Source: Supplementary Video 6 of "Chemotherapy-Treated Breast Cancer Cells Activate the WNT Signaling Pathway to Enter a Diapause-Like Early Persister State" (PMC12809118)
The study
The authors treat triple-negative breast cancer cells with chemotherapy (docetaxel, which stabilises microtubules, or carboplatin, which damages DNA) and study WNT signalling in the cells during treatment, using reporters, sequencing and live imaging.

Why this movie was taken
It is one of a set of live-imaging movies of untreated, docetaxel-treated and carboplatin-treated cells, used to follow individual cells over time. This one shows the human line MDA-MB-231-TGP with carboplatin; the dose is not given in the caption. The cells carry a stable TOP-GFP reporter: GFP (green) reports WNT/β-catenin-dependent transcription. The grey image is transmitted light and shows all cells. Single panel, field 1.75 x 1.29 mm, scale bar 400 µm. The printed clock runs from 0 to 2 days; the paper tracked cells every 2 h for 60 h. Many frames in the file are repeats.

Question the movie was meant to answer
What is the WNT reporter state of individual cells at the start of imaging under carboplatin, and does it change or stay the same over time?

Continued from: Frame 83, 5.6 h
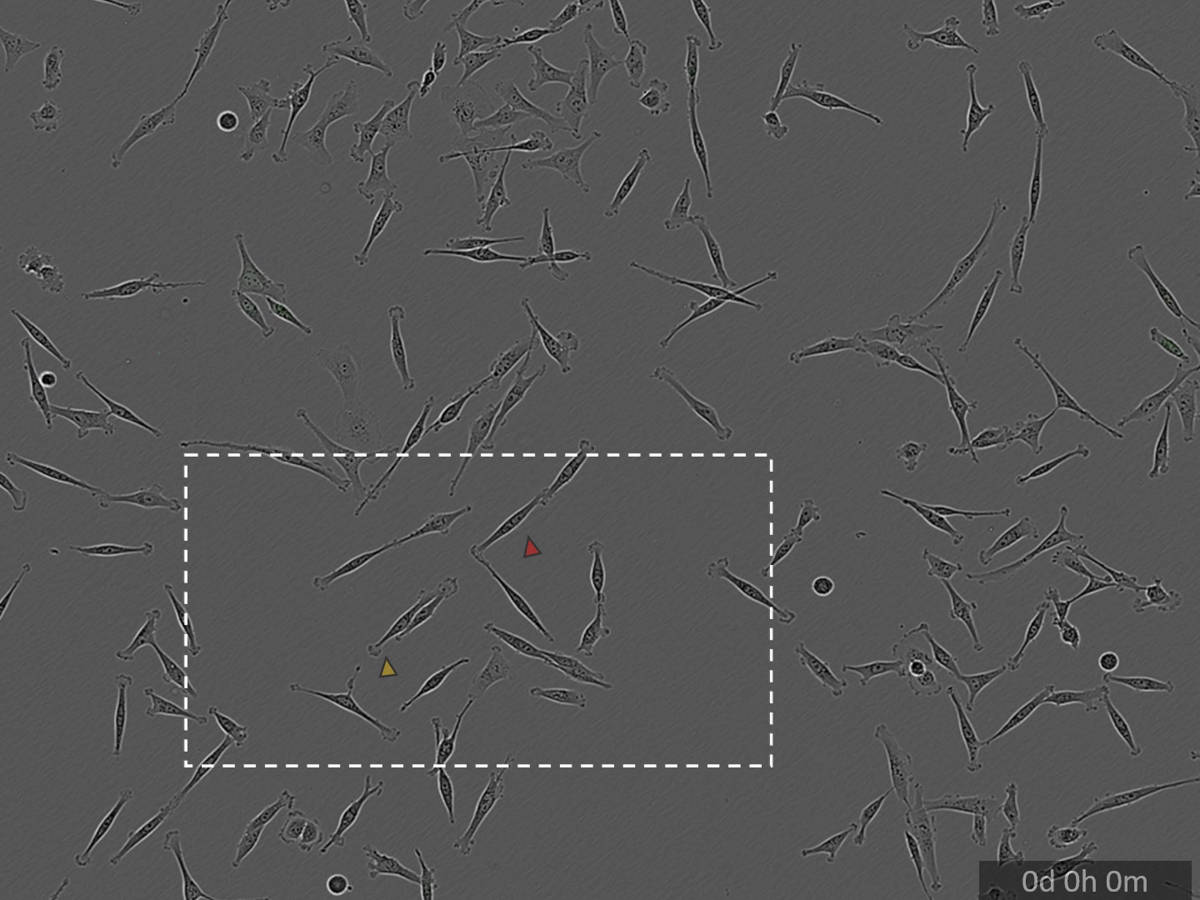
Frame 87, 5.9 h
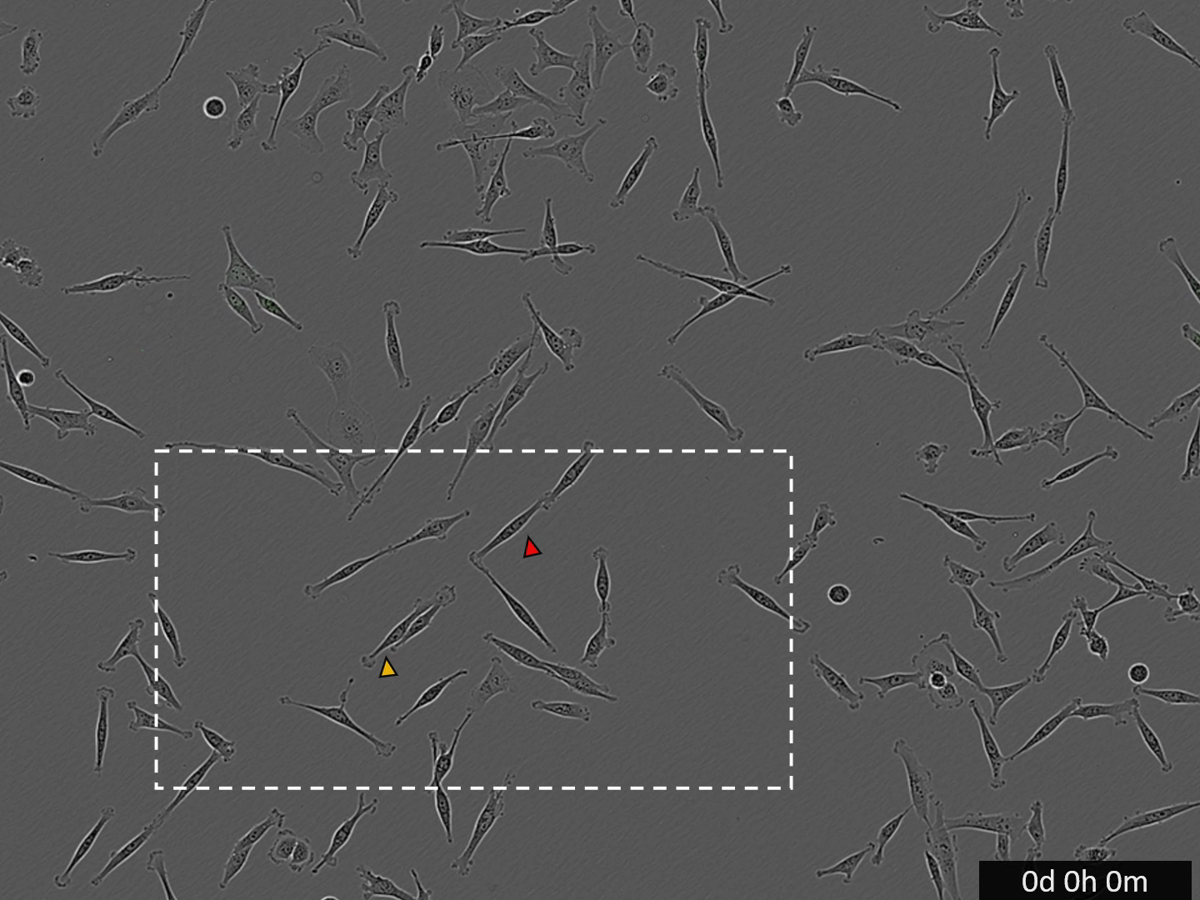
The cells are still at time zero: the clock reads 0 h, and the apparent spreading apart of neighbours is the view enlarging, not migration. Carboplatin and WNT signalling have had no further time to act, and the marked cells still show no clear TOP-GFP.

The closer view shows how these cells are poised to move. Most spindles have two opposite tips, several of them broadened or ruffled, but a cell near the marked flank-to-flank pair extends three processes. In other migrating mesenchymal cells, such processes compete through local Rac-driven actin assembly until one leads, so this cell may be between directions. The marked pair lies so close that its cells could be confused once they crawl or divide; any GFP appearing there will have to be assigned by following each cell body continuously.

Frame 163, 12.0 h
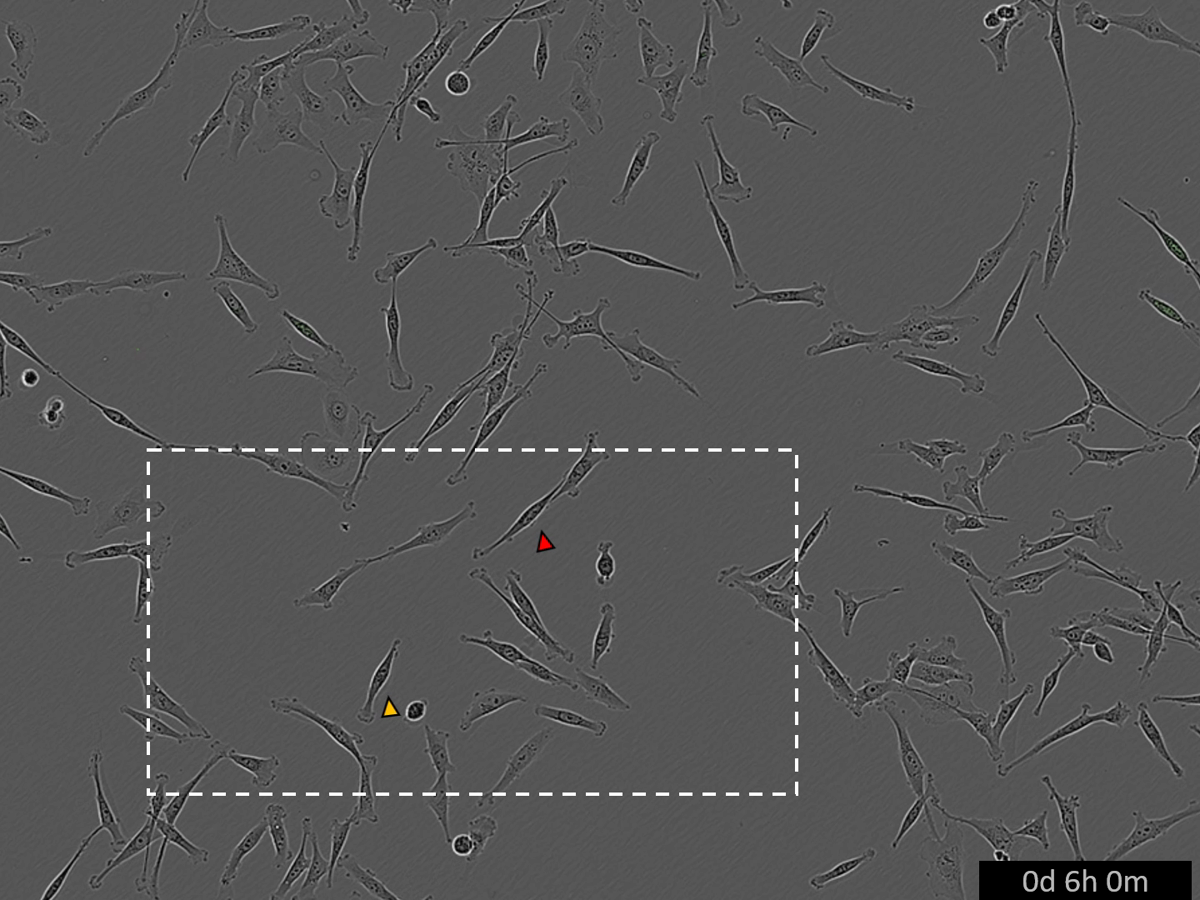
The cells are now moving: over the first 6 h of real time they crawl, regroup and in places round up, so carboplatin has not yet stopped adhesion or motility. The marked flank-to-flank pair slides tip to tip by 2 h and separates by 4 h; one cell apparently joins a spindle beside the other marked cell, while the arrowed one shifts away. That other marked cell stays attached to its neighbour. The three-process cell has become a bent spindle, supporting the idea that it was between directions.

Beside the separated marked cell, an unmarked spindle compacts by 2 h and is a dark, granular sphere by 6 h. Such slow rounding without division suggests early death or mitotic delay, but only re-spreading, division or fragmentation will decide.

Both marked cells remain without clear TOP-GFP, and the GFP-positive spindle seen at the start still carries it. Two GFP-positive cells at the field's edge may have crawled in, so they do not demonstrate switching.

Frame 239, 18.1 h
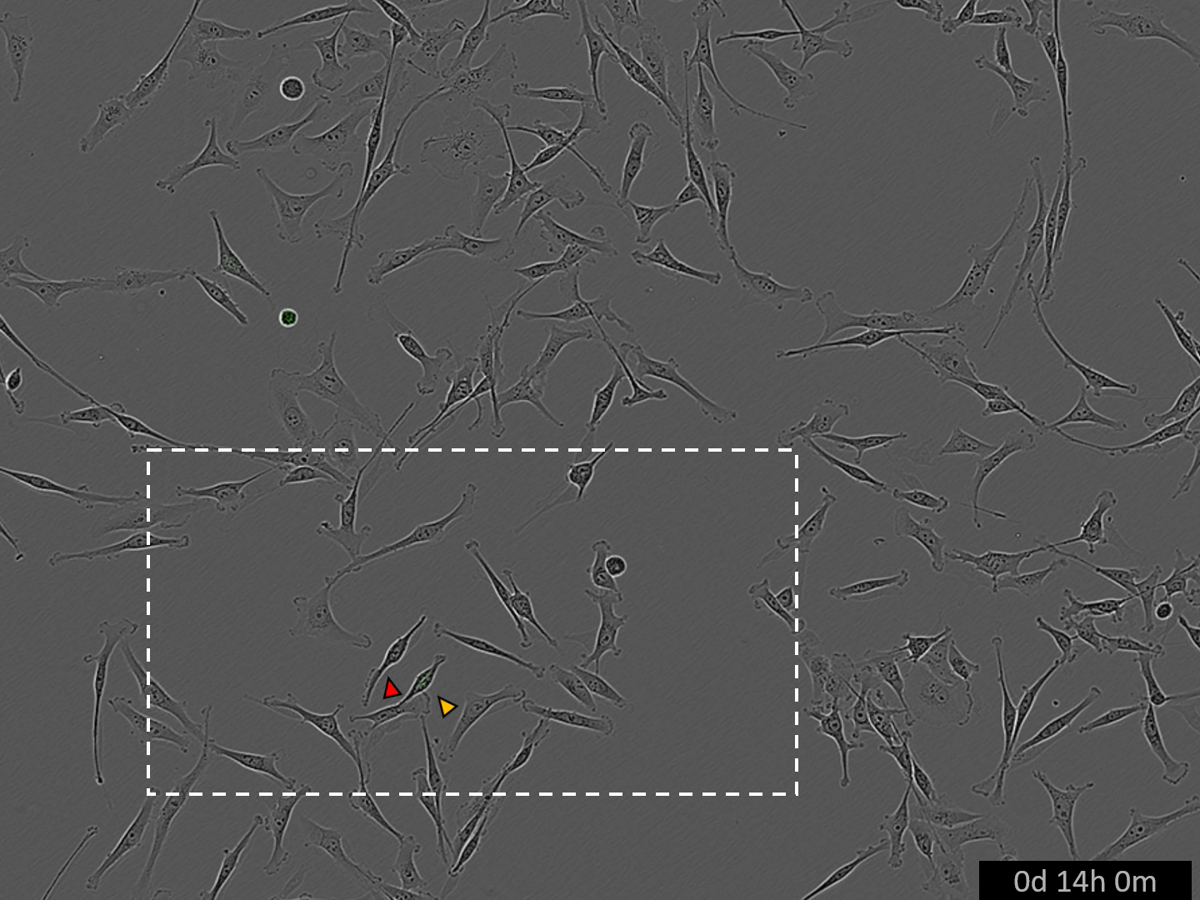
The cells keep crawling and dividing, so carboplatin has not yet imposed a uniform arrest. Near the first flank-to-flank pair, a spindle becomes a bright doublet by 8 h and spread cells replace it by 10 h, probably a division by a cell already past the drug-sensitive part of S phase.

The dark sphere gives the first sign of a gain in WNT output: it has no TOP-GFP at 6 or 8 h but faint GFP at 10 h. By 12 h compact, re-spreading bodies take its place, one faintly GFP-positive, touching a flat cell that has crawled up. Death is unlikely and delayed division probable, although 2 h sampling misses it. At 14 h a spindle there is clearly GFP-positive. Reporter transcription may have begun before mitosis, with GFP maturing afterwards.

Once the field-wide shift is allowed for, both arrows change cells between 10 and 12 h. One now marks the GFP-negative spindle the other had followed; the second marks the GFP-positive body from the sphere. The cells marked at 0 h are therefore not the one that lights up.

The original GFP-positive spindle rounds by 10 h and stays round at 14 h, keeping its GFP. Prolonged mitosis, detachment or death could explain this.

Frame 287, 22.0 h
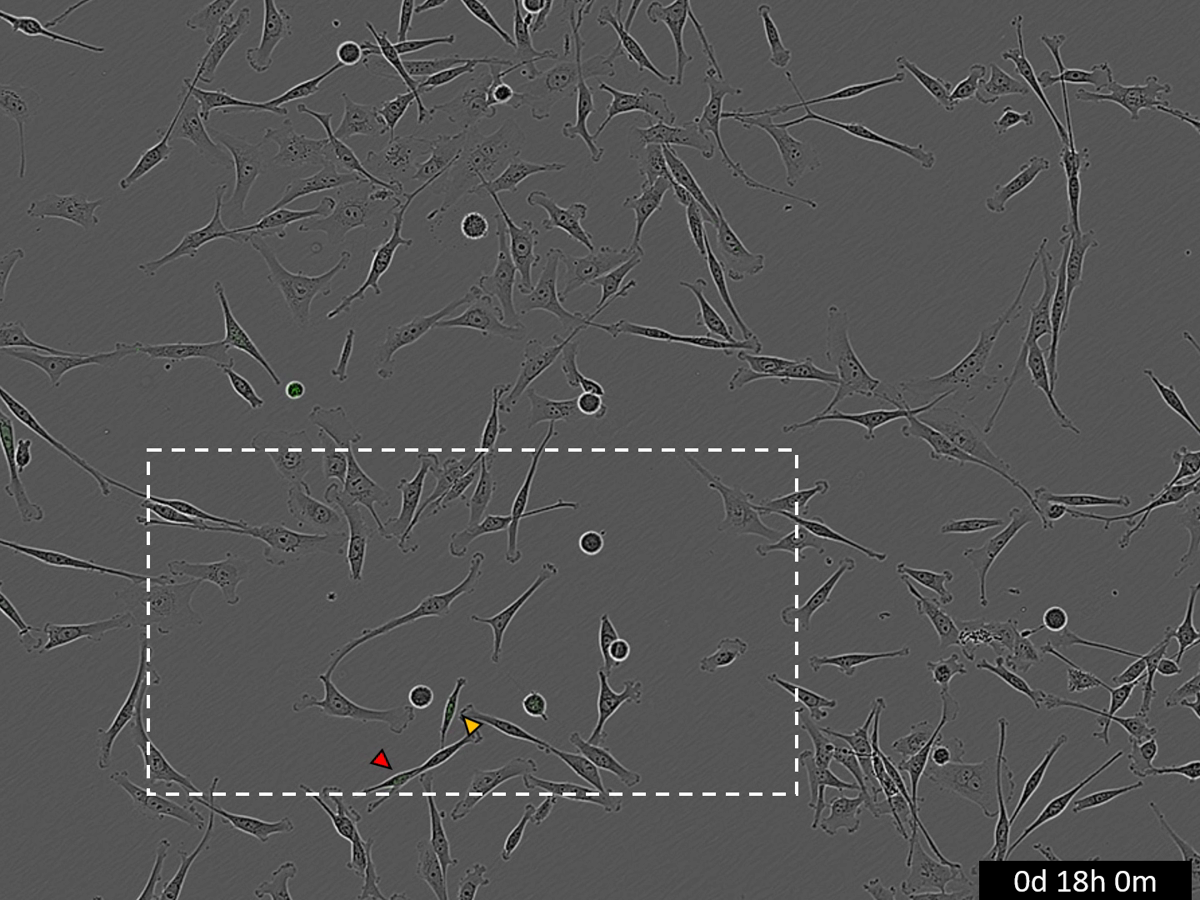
The marked TOP-GFP cell stays WNT-high: it changes from triangular at 16 h to a thin spindle at 18 h and keeps its GFP, now for at least 4 h, although stable GFP could outlast β-catenin/TCF transcription.

The other arrow changes cells again. The GFP-negative spindle it marked at 14 h is compact at 16 h and a sphere by 18 h, while the arrow moves to a lower spindle with faint GFP at both times. That spindle emerges from the cells lying against the GFP-positive one at 14 h, where the earlier sphere re-spread. The two are therefore probably sisters that share their mother's WNT state, although a flat GFP-negative cell had joined the same cluster and could be the source instead.

A second nearby cell shows faint GFP and rounds by 18 h. Beside the original GFP-positive sphere, a triangular neighbour with no clear GFP at 10–12 h has also gained it, a separate candidate for switching on.

Entry into division continues under carboplatin: several spheres and a doublet seen at 16 h are replaced by spread cells at 18 h. One sphere with a dark central band, probably a metaphase plate, becomes a granular, blebbing, spreading cell, so blebbing can accompany mitotic exit and need not mean death. The original GFP-positive cell has stayed round since 10 h, too long for normal division. The cells' shared displacement after 14 h is a field shift, not migration.

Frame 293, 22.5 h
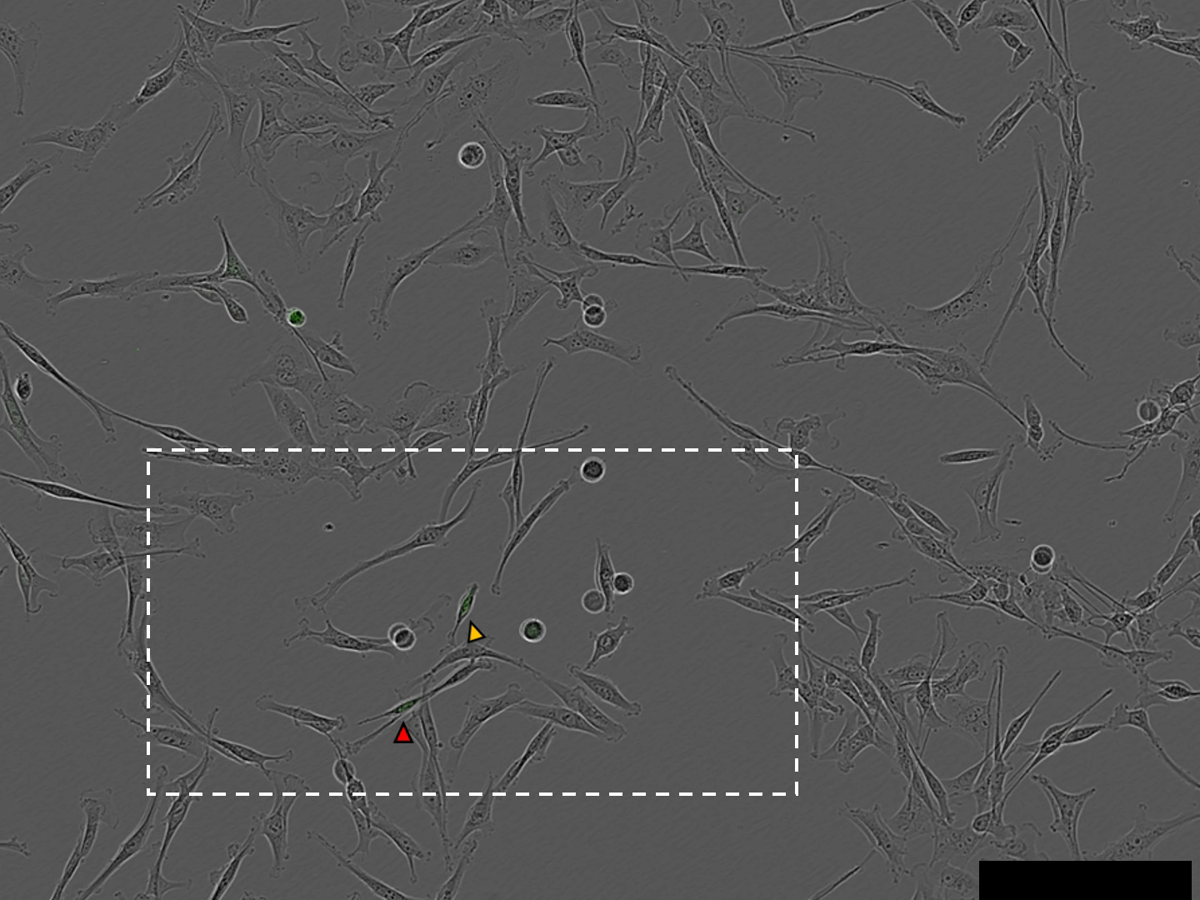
Both marked cells, probably sisters, are now WNT-high: the lower one has brightened from faint TOP-GFP at 18 h to a clear signal, while its crossing partner stays dark. After allowing for the field-wide shift, its cell body is about where it was at 18 h, so an arriving neighbour does not explain the signal. Rising β-catenin/TCF transcription is plausible, with GFP maturation delaying its appearance, or GFP inherited from the mother cell may still be maturing. The upper marked spindle keeps its GFP. The clock is blanked and two time points are blended here, so doubled outlines of spheres are one cell seen twice, not divisions or contacts.

Several spheres have neither re-spread nor clearly divided, including the original GFP-positive cell and the GFP-positive one near the marked pair. The second keeps its GFP, so its signal is not transient, but sustained rounding fits mitotic arrest, detachment or early death better than normal division. Adherent neighbours still remodel their processes and contacts, so carboplatin has not broadly stopped motility.

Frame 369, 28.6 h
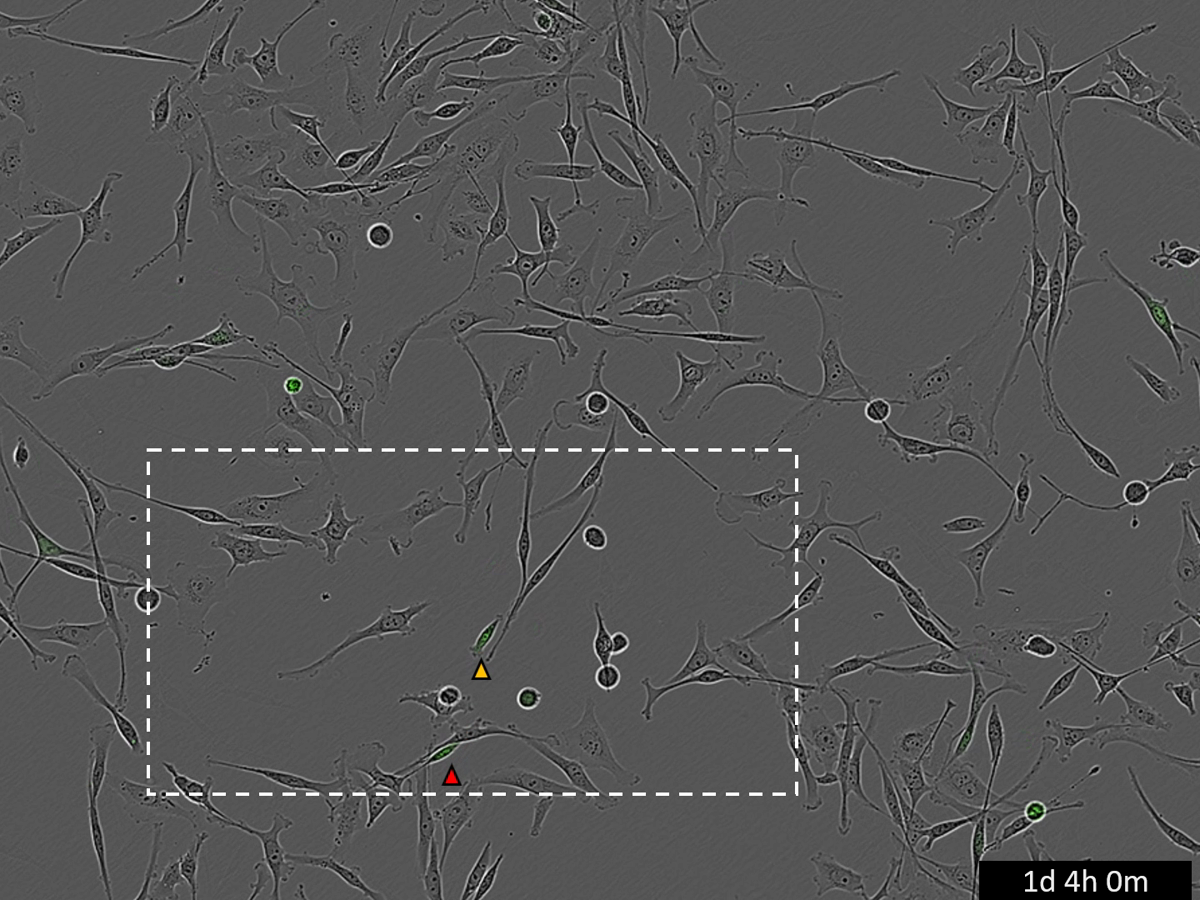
Both marked cells remain WNT-high: each spindle keeps TOP-GFP at 22, 24, 26 and 28 h while crawling and without dividing. The lower cell's signal, faint since 16 h, has now passed the persistence test, which supports sustained β-catenin/TCF output, although long-lived GFP could stretch a shorter pulse. The upper cell settles at the tip of a GFP-negative spindle, so contact has not visibly equalised their reporter states.

Other cells gain GFP independently. Beside the original GFP-positive sphere, the triangular neighbour brightens steadily and a spindle against it becomes positive by 22–24 h. Near the lower right, an adherent cell with weak GFP at 22 h is much brighter at 24 h while still spread, then rounds by 26 h; its rise before rounding cannot be put down to compaction. The GFP-positive spindle at the right edge probably crawled in.

Both older GFP-positive spheres remain round, far longer than normal mitosis. Elsewhere, a sphere becomes a small doublet at 24 h and is gone by 26 h, probably a completed division. Below the lower marked cell, a rounded cell is replaced by a granular, blebbing patch on spreading cells at 24 h, and only flat cells remain at 26 h. This fits a delayed exit from mitosis better than death.

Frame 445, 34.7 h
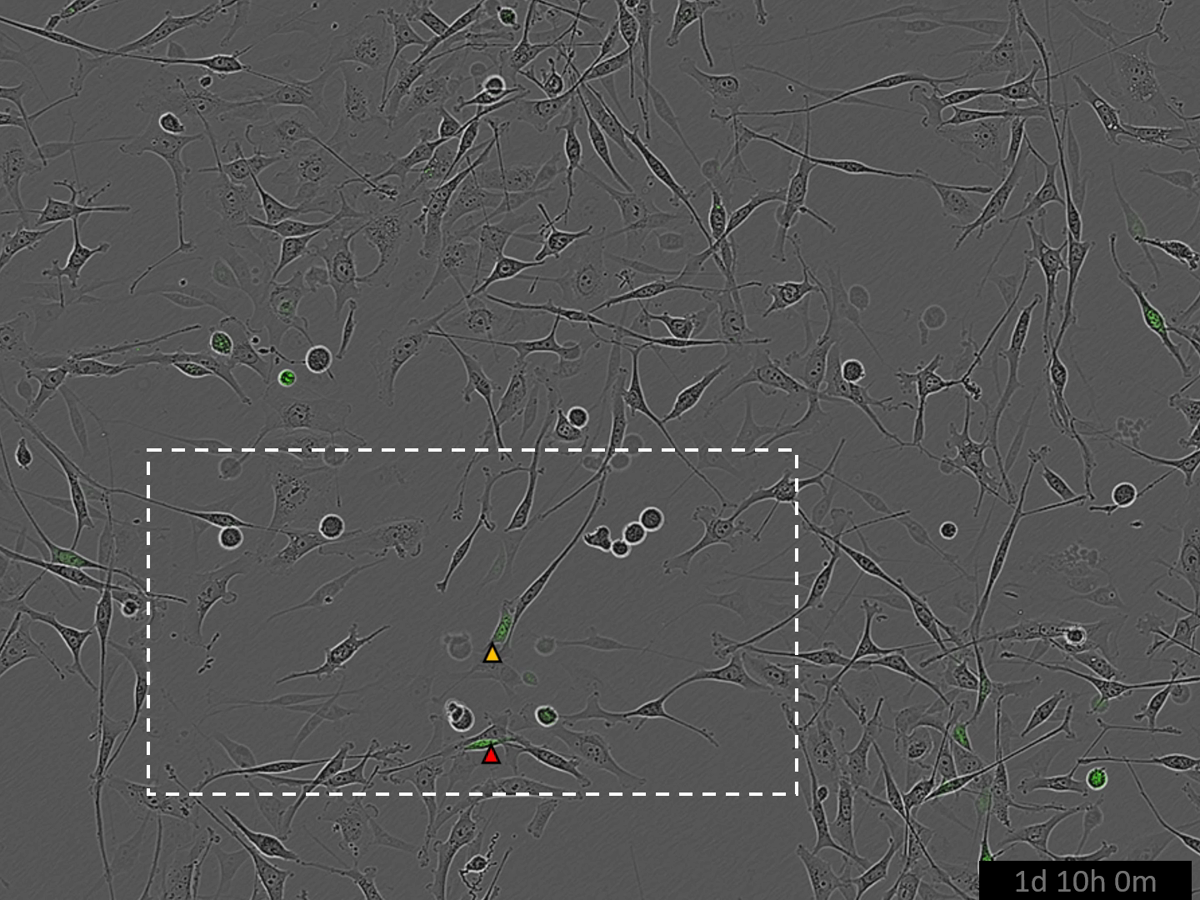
Both marked cells hold their WNT-high state: each keeps TOP-GFP through 30, 32 and 34 h, still adherent and undivided. The lower signal has now lasted 18 h and the upper one 20 h, which favours continued β-catenin/TCF transcription, although slow GFP turnover could contribute.

More cells are now rounding and staying round. A star-shaped GFP-negative cell in the outlined area rounds by 30 h and is still a sphere at 34 h; the triangular GFP-positive cell near the original GFP-positive sphere also compacts and stays round. Rounding is therefore not confined to either WNT state and probably reflects mitotic delay, detachment or early death.

Some round cells bleb violently and then recover. Above the outlined area, a sphere gives way to a granular, blebbing body at 30 h, and a granular cell spreads there by 32–34 h. At the edge of the outline, another sphere blebs at 32 h, and by 34 h a flat cell with a small round body lies there. Blebbing followed by spreading is typical of cells leaving mitosis, so these look like delayed or failed divisions, and blebs at one time point do not prove death.

Unmarked spheres and irregular bodies regroup into a chain of four by 34 h, probably loose cells drifting together. At lower right, adherent cells show GFP that was weak or unclear earlier, further candidates for switching on.

